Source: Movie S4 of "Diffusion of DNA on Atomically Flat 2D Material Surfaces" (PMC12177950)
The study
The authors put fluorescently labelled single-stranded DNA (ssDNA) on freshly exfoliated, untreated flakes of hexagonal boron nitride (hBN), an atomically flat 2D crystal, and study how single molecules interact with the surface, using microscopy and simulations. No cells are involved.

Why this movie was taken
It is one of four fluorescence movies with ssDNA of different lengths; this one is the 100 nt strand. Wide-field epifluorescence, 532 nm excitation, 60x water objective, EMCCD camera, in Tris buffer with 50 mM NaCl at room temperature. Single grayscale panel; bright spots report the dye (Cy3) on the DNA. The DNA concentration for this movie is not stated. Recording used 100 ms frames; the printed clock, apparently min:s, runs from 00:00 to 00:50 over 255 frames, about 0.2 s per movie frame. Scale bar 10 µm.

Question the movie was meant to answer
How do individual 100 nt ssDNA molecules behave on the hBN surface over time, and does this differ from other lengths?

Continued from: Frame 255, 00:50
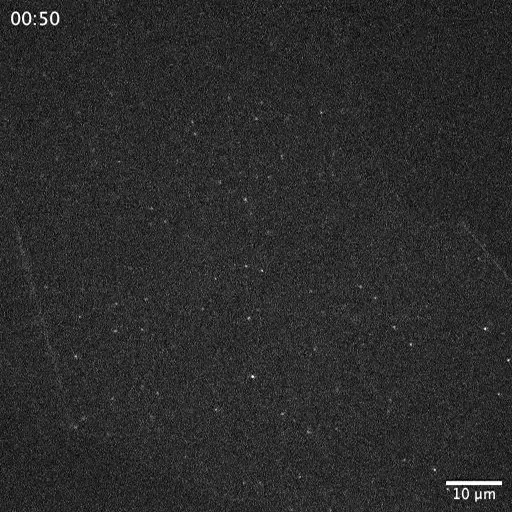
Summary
Single 100 nt strands adsorb to hBN, probably by laying many bases flat on the crystal, and then behave unequally. Some stay within about 0.1 µm for many seconds, including one held from about 00:29 to 00:38. Others wander through small successive steps, typically 0.4-1 µm in a few seconds and up to about 1.4 µm between 00:43 and 00:48, usually within patches a micrometre or two across. Neighbours that stay still rule out drift. Cy3 also switches on and off, and many spots darken and relight almost in place; one is dark from 00:22 to 00:26. Right of the lower centre, blurred signals recur, as expected of something that moves too fast to stay sharp during an exposure. The number of visible spots falls only by about a tenth in 50 s, so landing or recovery from darkness nearly offsets bleaching, release or darkening. The two straight flake edges lose a little over 40% of their excess brightness.

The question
The movie answers this partly. The 100 nt strands mix pinning with slow, stop-and-go surface motion. Followed frame to frame, visible strands spread at roughly 0.008 µm²/s on average, but unevenly: in a few seconds about a third move more than 0.4 µm and about a third less than 0.2 µm. Trapping at defects, many base contacts and confinement by step edges could produce this, but none is visible here. The same measurement on the companion movies gives similar average spreading for 35 nt and several times faster spreading for 7 nt, though strand lengths are known only from file order and flakes differ. Thus short DNA moves faster, while 35 and 100 nt cannot be separated with confidence. Sites that recur, such as a pair in the upper flake about 3 µm apart, do not prove that one molecule stayed throughout, and fast strands blur out of view. Emitters in the crystal are unlikely to explain most spots: untreated hBN did not fluoresce visibly in pure water in other work (PMC10533396), and two companion movies of another flake, whose exact conditions are unlabelled, show only a handful of spots.

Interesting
1. Pinned and creeping strands lie side by side on one crystal. A patchwork of defects could trap some strands and confine others to small territories. I am confident of the two behaviours but unsure of the cause. Tracking fresh strands over the same flake, then mapping traps and steps by atomic force microscopy, would test it.

2. Sites relight after long gaps. The bright site near the lower edge, dark by 00:16, lights again at 00:29 and 00:38 about 0.4 µm away. A sticky defect that recaptures strands, or a long Cy3 dark state with slight movement, would fit. Dark times of ATTO647N on hBN spread very broadly (PMC13195644), so long gaps need not mean departure. A buffer washout and a second dye colour would separate these.

3. The edge lines fade by over 40% while flake spots stay numerous and sharp. Scattering should not fade, so the lines probably include bleachable fluorescence, perhaps dense, slowly exchanging DNA. My confidence is moderate. Recovery after dark pauses and unlabelled DNA would test it.

